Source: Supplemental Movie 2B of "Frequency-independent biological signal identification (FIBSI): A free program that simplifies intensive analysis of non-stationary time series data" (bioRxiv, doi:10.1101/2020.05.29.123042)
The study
The authors present a free program that detects events in raw time series. One test case is gut motility in living larval zebrafish, filmed by fluorescence and compared between unfed and fed animals.

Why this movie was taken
It is an example of an unfed larva, about 7-8 days post-fertilization. The genotype is not stated for this movie: unfed larvae were wild-type AB or Tg(-8.3phox2bb:Kaede). The larva was bathed in Nile Red for 2-4 h, then anaesthetised with tricaine, embedded in agarose and imaged at 22 °C on a confocal microscope (10X). Red is Nile Red, a contrast dye that outlines the intestinal tract and its lumen; it is not a calcium or activity reporter. Single panel, no labels, clock or scale bar. One acquired frame = 0.659 s, played at 30 frames/s; many frames in the file are duplicates, so timing per file frame is uncertain. Original acquisition was 1.406 µm/pixel; the scale of this file is not stated.

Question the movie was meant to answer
What movements, if any, can be seen along the gut of an unfed larva, and where, in which direction and how often do they occur?

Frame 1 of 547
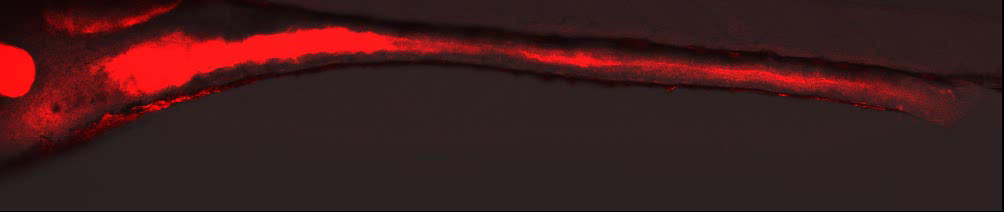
The subject is the gut of an unfed zebrafish larva, a stomachless tube running from a wide intestinal bulb near the head, through the mid-intestine, to the vent at the tapering far end. A folded epithelium lines it, wrapped in circular and longitudinal smooth muscle. In larvae of this age, other work shows that pacemaker-like interstitial cells and enteric neurons coordinate this muscle, with waves commonly running toward the mouth in the bulb and toward the vent farther back. Without food, any movement here would reflect ongoing activity rather than a response to a meal. Tricaine, which blocks sodium channels, and the cool 22 °C bath may both dampen it.

Nile Red reports where lumen contents lie, so wall contractions should appear as narrowing or displacement of the dye. At this moment the bulb holds a broad pool with scalloped margins, probably shaped by epithelial folds. The pool tapers into a thin thread in the mid-intestine, with one fuller stretch partway along and a dimmer column toward the vent. The narrow stretches could be contracted or simply empty; one frame cannot decide. Bulb signal looks saturated, so movement there will be readable mainly at its edges. The intense rounded body ahead of the bulb is unidentified, possibly the gallbladder or lipid-rich yolk remnant.

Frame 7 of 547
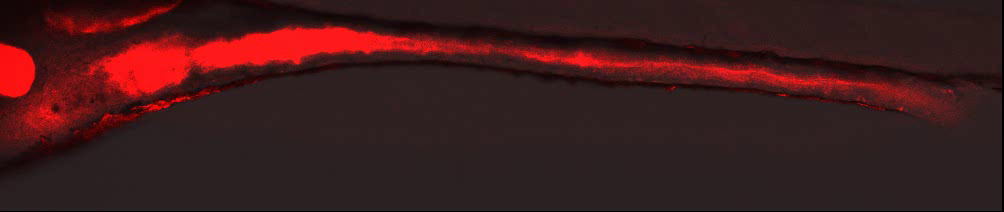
A ring of circular smooth muscle is probably contracting in the intestinal bulb and travelling toward the mouth, so this unfed gut is active despite the anaesthetic. The narrowest point begins in the posterior bulb and moves headward over the first four frames to the ventral shoulder, where the wall closes in from both the dorsal and ventral sides. There the Nile Red pool shrinks to about half its width, leaving two lobes joined by a thinner, speckled neck. This fits the mainly mouthward waves reported in the anterior gut of larvae this age (PMC11611181). Because the body wall beneath stays put, whole-animal movement is an unlikely cause, though the gut sliding out of the optical section could exaggerate the gap.

Farther back, the fuller mid-intestinal stretch keeps its width, so I see no mid-intestinal contraction yet. The column just ahead of the terminal gut thins slightly, which could be mild muscle tone or contents shifting. Calcium-driven myosin activity would normally power such contractions; Nile Red shows only the displaced contents.

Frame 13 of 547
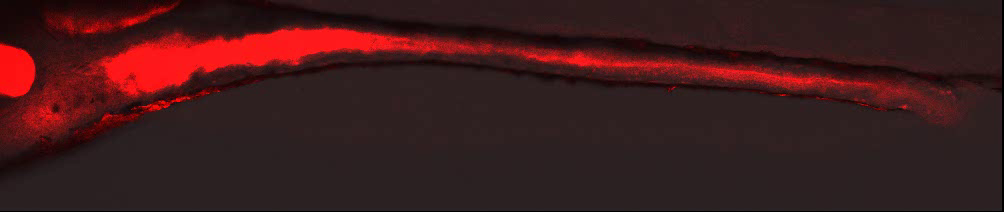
The bulb's circular muscle is probably relaxing at the shoulder: the wall draws back and Nile Red-labelled contents rejoin the two lobes. Reopening takes about four or five frames, much like closure, so the muscle lets go about as quickly as it tightened. A faint narrowing appears farther headward as the neck widens, so the ring probably continues toward the mouth while it weakens. The dorsal margin smooths out, while a shallow ventral notch persists and may be remaining tone or a resting epithelial fold. Relaxation would normally follow falling calcium and reduced myosin activity, with the contents pushing the wall outward.

A weakening mouthward wave would stir the contents more than transport them, although saturation hides its shallowest part.

Farther back, the mid-intestinal thread stays narrow. Near the vent, the ventral wall of the terminal gut bends inward, first close to the vent and then farther headward by the last frame. This is probably a separate hindgut contraction; rectal contractions are known in larvae of this age (PMC7859111).

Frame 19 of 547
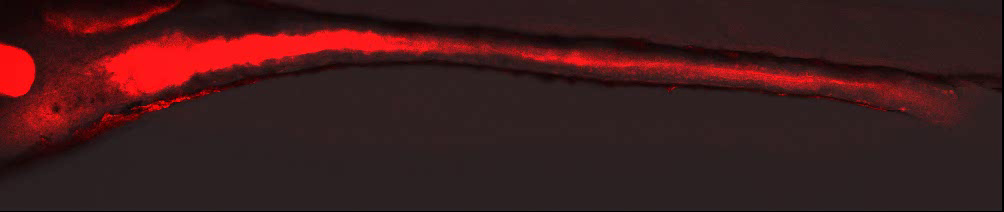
The posterior bulb wall is starting the next contraction, just headward of the outlet into the mid-intestine. The dorsal wall dips gradually into the Nile Red-labelled pool while the ventral wall rises to a straighter, higher edge, narrowing the lumen by roughly a quarter to a third. The pool headward keeps nearly its full width, and the body wall does not move, so this is local rather than whole-larva displacement. The dip stays in about the same place and contents remain continuous, giving no travel direction within these frames. This is also farther tailward than the point where the first squeeze pinched deepest, near where that squeeze was first seen, so the muscle here may be the usual starting site.

Farther back, the mid-intestinal thread shows no clear travelling narrowing. In the terminal gut, the ventral indentation deepens for a frame or two, shifts slightly headward and then flattens out by the end. It is therefore a brief contraction that relaxes, which strengthens the reading of a separate hindgut movement.

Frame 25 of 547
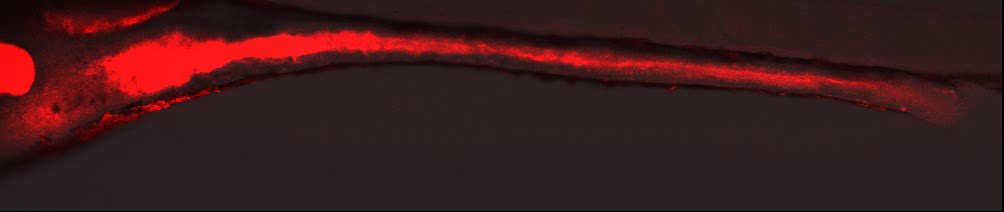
The circular muscle of the posterior bulb is still contracting, and the narrowed zone is now creeping toward the head. The ventral shoulder, where the wide Nile Red-labelled pool steps down to a narrower column, retreats headward over the interval, while a dorsal dip deepens almost opposite it. The lumen there loses roughly a third of its width. The displacement fits the mouthward waves known from the larval bulb, and repeats the path of the first one.

Contents remain continuous so far, so the ring has not yet pinched the pool into two lobes.

At the same time a second movement begins in the opposite direction. Where the bulb tapers into the mid-intestine, the bright column thins, and just beyond it a fuller patch of contents appears and shifts tailward. The muscle near the outlet is probably squeezing toward the vent as well as toward the mouth; in other larvae, waves likewise spread both ways from mid-gut (PMC7859111). The ring itself is not yet distinct, and contents or folds shifting through the section could contribute. The terminal gut stays relaxed, with no clear hindgut wave.

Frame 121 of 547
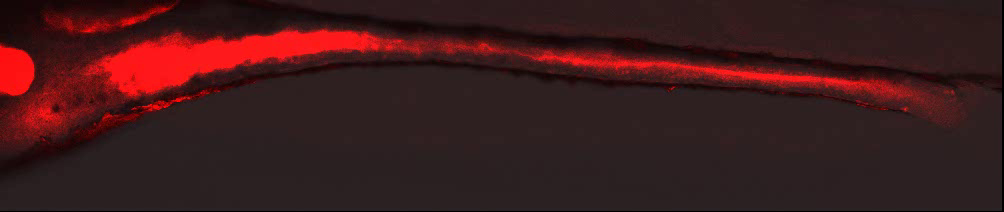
The bulb's circular muscle is contracting rhythmically, and every ring travels toward the mouth. Four waves sweep from the posterior bulb past the ventral shoulder about 25 frames apart, roughly 16 s if each file frame is one acquisition. The first is the deepest: it closes the labelled lumen at the shoulder, then narrows the front chamber as tissue ahead of the bulb brightens, probably from contents displaced headward. The next three become progressively shallower, and in the latest cycle contents thin to a narrow, speckled neck before refilling. The regular interval suggests a stable pacing site, probably interstitial or enteric, but the dye cannot identify it.

The mid-intestine meanwhile carries a wave toward the vent. Contents gather in its proximal part, then a bright bolus runs tailward with a dim gap opening behind it, reaches the terminal gut and stalls. Part of it disperses, and I see no expulsion. This explains why the proximal mid-intestine is now depleted while the column toward the vent is brighter. A second tailward wave is just leaving the bulb outlet. Near the vent, the ventral wall indents repeatedly, probably a faster hindgut rhythm.

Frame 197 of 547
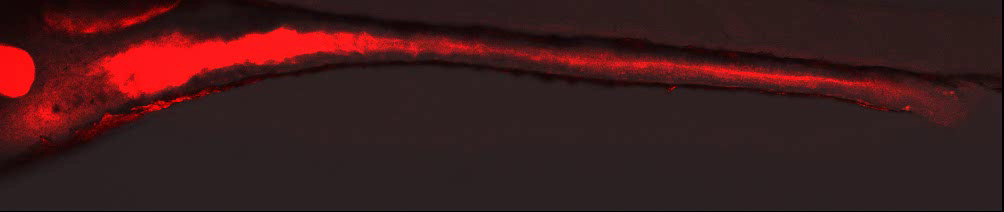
The bulb's circular muscle keeps its rhythm of about 25 frames per wave, but the contractions are now shallow: the wall dips without pinching the lumen into a neck. Each dip still begins in the posterior bulb and passes headward over the shoulder, so the direction is unchanged while the depth has fallen.

Near the end, the posterior bulb behaves differently. It loses its dorsal bulge, narrows by about a third and holds there for several frames while its Nile Red pool becomes speckled; the narrowed zone then moves tailward into the outlet. The wall is probably starting a wave toward the vent, because a fuller column of contents spreads along the proximal mid-intestine ahead of it. The gut tilting through the optical section would also thin the signal, but would not explain the ordered tailward shift.

Earlier in the interval, the previous tailward wave carried a fainter patch through the mid-intestine toward the terminal gut. Refilling of the proximal mid-intestine therefore belongs to a repeating cycle. The terminal gut is not holding one posture: its ventral wall dips every 10 frames or so, each dip moving headward.

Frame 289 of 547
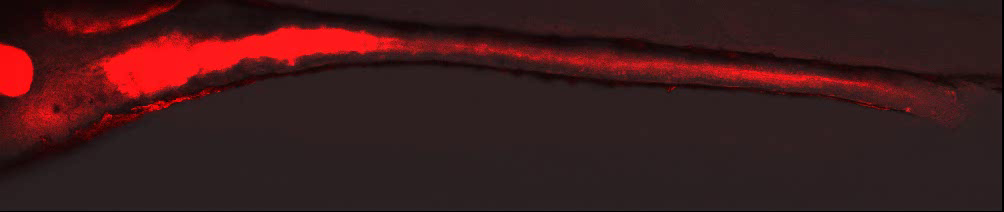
The bulb's muscle is still sending contractions toward the mouth, with four crossing the shoulder in this interval at the same spacing of about 24 frames. In the latest full cycle the wall indents at the shoulder on both sides. The dorsal dip then passes headward, flattening the dorsal hump, and the bulb's front end narrows and turns speckled as the hump recovers behind it. The front then refills, and a new dip forms behind the shoulder. An earlier cycle was deeper than its neighbours, so depth varies while timing does not. The lumen never pinches shut, so the waves probably stir contents more than they transport them.

The mid-intestine completes another tailward wave. The bright column gathered beyond the outlet is swept as a compact bolus along most of the mid-intestine and fades just short of the terminal gut, while some contents reappear behind it, probably backflow. A fainter wave then starts at the outlet, which is why the proximal mid-intestine is thin again while the posterior bulb has regained its solid pool. The terminal gut continues its quick headward indentations, and I see no expulsion.

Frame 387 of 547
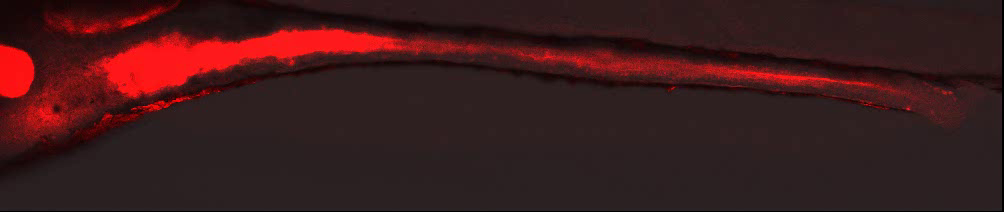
The bulb's muscle is still producing mouthward waves at an unchanged interval of about 24 frames, with four crossing the shoulder since the last note. They differ in depth, the latest narrowing the shoulder by roughly 40% and some earlier ones far less. In this cycle the dorsal wall dips at the shoulder, then the ventral wall just headward lifts away from the stationary body wall as the front chamber narrows. That chamber refills while a new dip starts farther tailward. Pacing therefore persists without food, although Nile Red cannot show whether interstitial cells, nerves or the muscle itself set it. The lumen never closes, so the wave probably mixes contents.

The mid-intestine sends another wave toward the vent. A brighter patch of Nile Red-labelled contents leaves the outlet and shifts steadily tailward, leaving a dimmer stretch behind. It carries less dye than the early boluses and has reached only the middle of the tube. The wave that began before this interval also weakened there, with only a faint, uncertain trace beyond. Circular muscle is probably closing behind each patch, though the dye marks its rear edge rather than the ring. The terminal gut keeps its quick rhythm, with no expulsion.

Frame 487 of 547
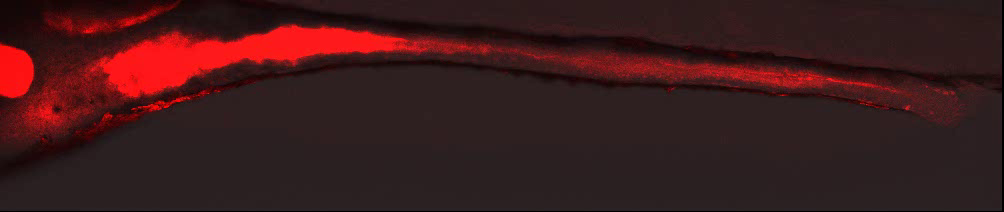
The bulb's circular muscle keeps contracting in a shallow mouthward rhythm, with four more waves passing at about 24-frame intervals. In the last frames a fresh dip forms behind the shoulder with a ventral bulge of the wall opposite it, as in earlier cycles. It is the next wave on its way from the posterior bulb, so the rhythm's starting region is stable. The lumen stays open, consistent with mixing.

Midway through the interval another tailward wave leaves the bulb outlet and carries a modest patch of contents through the proximal mid-intestine, fading about halfway along the tube. Its passage leaves the posterior bulb fuller than at the last note and the middle of the mid-intestine poorer in dye.

Toward the vent, the single bright thread has become wider, dimmer and streaked. Its total Nile Red signal barely changes, so this is spreading rather than accumulation: the wall has probably relaxed and contents lie between lengthwise epithelial folds, although tilt through the optical section could also broaden the column. The terminal gut is dimmer than early in the movie and continues its quick headward indentations, without clear expulsion.

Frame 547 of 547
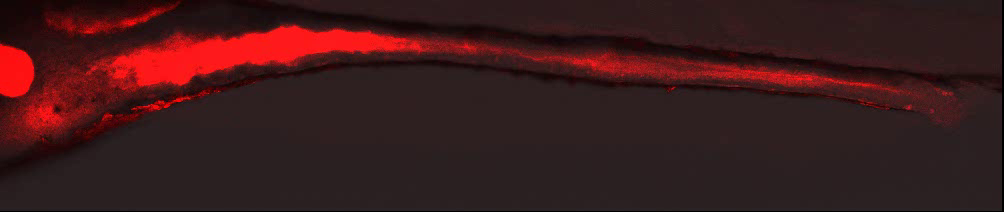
The bulb's circular muscle sends contractions toward the mouth while mid-intestinal contents move toward the vent, so the two regions are working in opposite directions. The bulb keeps its usual spacing, but most of these waves are shallow. The last one deepens as it nears the front: the wall dips just headward of the shoulder, dorsally and ventrally, and the front chamber abruptly narrows by about half and turns speckled. A weaker dip had begun in the posterior bulb some 15 frames earlier, which again supports a mouthward wave, although front-end contents could also have left the optical section.

In the mid-intestine, a bright patch of Nile Red-labelled contents starts just beyond the bulb outlet and shifts steadily tailward, trailing a thin, dim stretch. The outlet narrows as the patch leaves, so circular muscle is probably squeezing behind it, though the dye shows the rear of the patch rather than the ring itself. Toward the vent, the broad column has slimmed a little again, so its earlier widening was at least partly temporary. I see no expulsion. Without food, this gut keeps all its rhythms going: bulb, mid-intestine and the quick terminal indentations.

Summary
Circular muscle keeps this unfed gut moving in three rhythms, outlined by Nile Red in the lumen. In the bulb, rings start in the posterior bulb near the outlet and travel toward the mouth. The deepest come early, closing the labelled lumen at the shoulder around frames 29–32 and narrowing it by about half near 55 and 80; later ones are shallower and probably mix contents.

From about the same outlet region, slower waves run toward the vent, each sweeping a patch of contents ahead of it. The first bolus reaches the terminal gut near frames 80–90 and the third fades just short of it near 250; later patches carry less dye and fade about halfway. Near the vent, the ventral wall dips quickly and repeatedly, each dip moving headward.

Other work describes the same layout: mouthward waves in the anterior gut, ventward waves in the mid-intestine and rectal waves that are more often mouthward (PMC11611181). Nile Red cannot identify the pacemaker. I saw no expulsion.

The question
Answered for place, direction and rhythm. Bulb: 22 mouthward waves begin and one is already under way at the start, 24.4 ± 1.0 frames apart. Mid-intestine: seven ventward waves, about 81 frames apart. Terminal gut: headward dips about every 10 frames.

The file frames are not repeats, because image noise renews in every one. If each is a 0.659 s acquisition, the movie lasts 6 min and the intervals are about 16 s, 54 s and 7 s (roughly 3.7, 1.1 and 9 per minute). Skipped frames would make these intervals longer. Speeds cannot be given in micrometres, because the scale is not stated, and saturation hides the shallowest bulb waves.

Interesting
1. The two main wave trains start near the same place but run at different rates, with about one ventward wave for every 3.3 mouthward waves. Some ventward waves leave as a bulb wave starts, others do not, so coupling is unproven. They may share a pacing region whose tailward spread is often blocked, or have separate pacemakers. Test: image smooth-muscle calcium along the whole gut, with and without nerve block.

2. Bulb timing stays nearly constant while contraction depth falls sharply after the first hundred frames. Timing and strength may be controlled separately, or tricaine may weaken the muscle's drive. The pattern is clear; the cause is a guess. Test: vary tricaine and record longer.

3. Nile Red signal falls along the middle of the mid-intestine and at the terminal gut, while nearby static tissue shows no matching steady loss. Simple bleaching is therefore less likely than depletion by ventward transport, dye entering tissue or a shift of the gut in the optical section. Moderately sure of the loss, less of the cause. Test: unsaturated volumes with a non-absorbed luminal tracer.

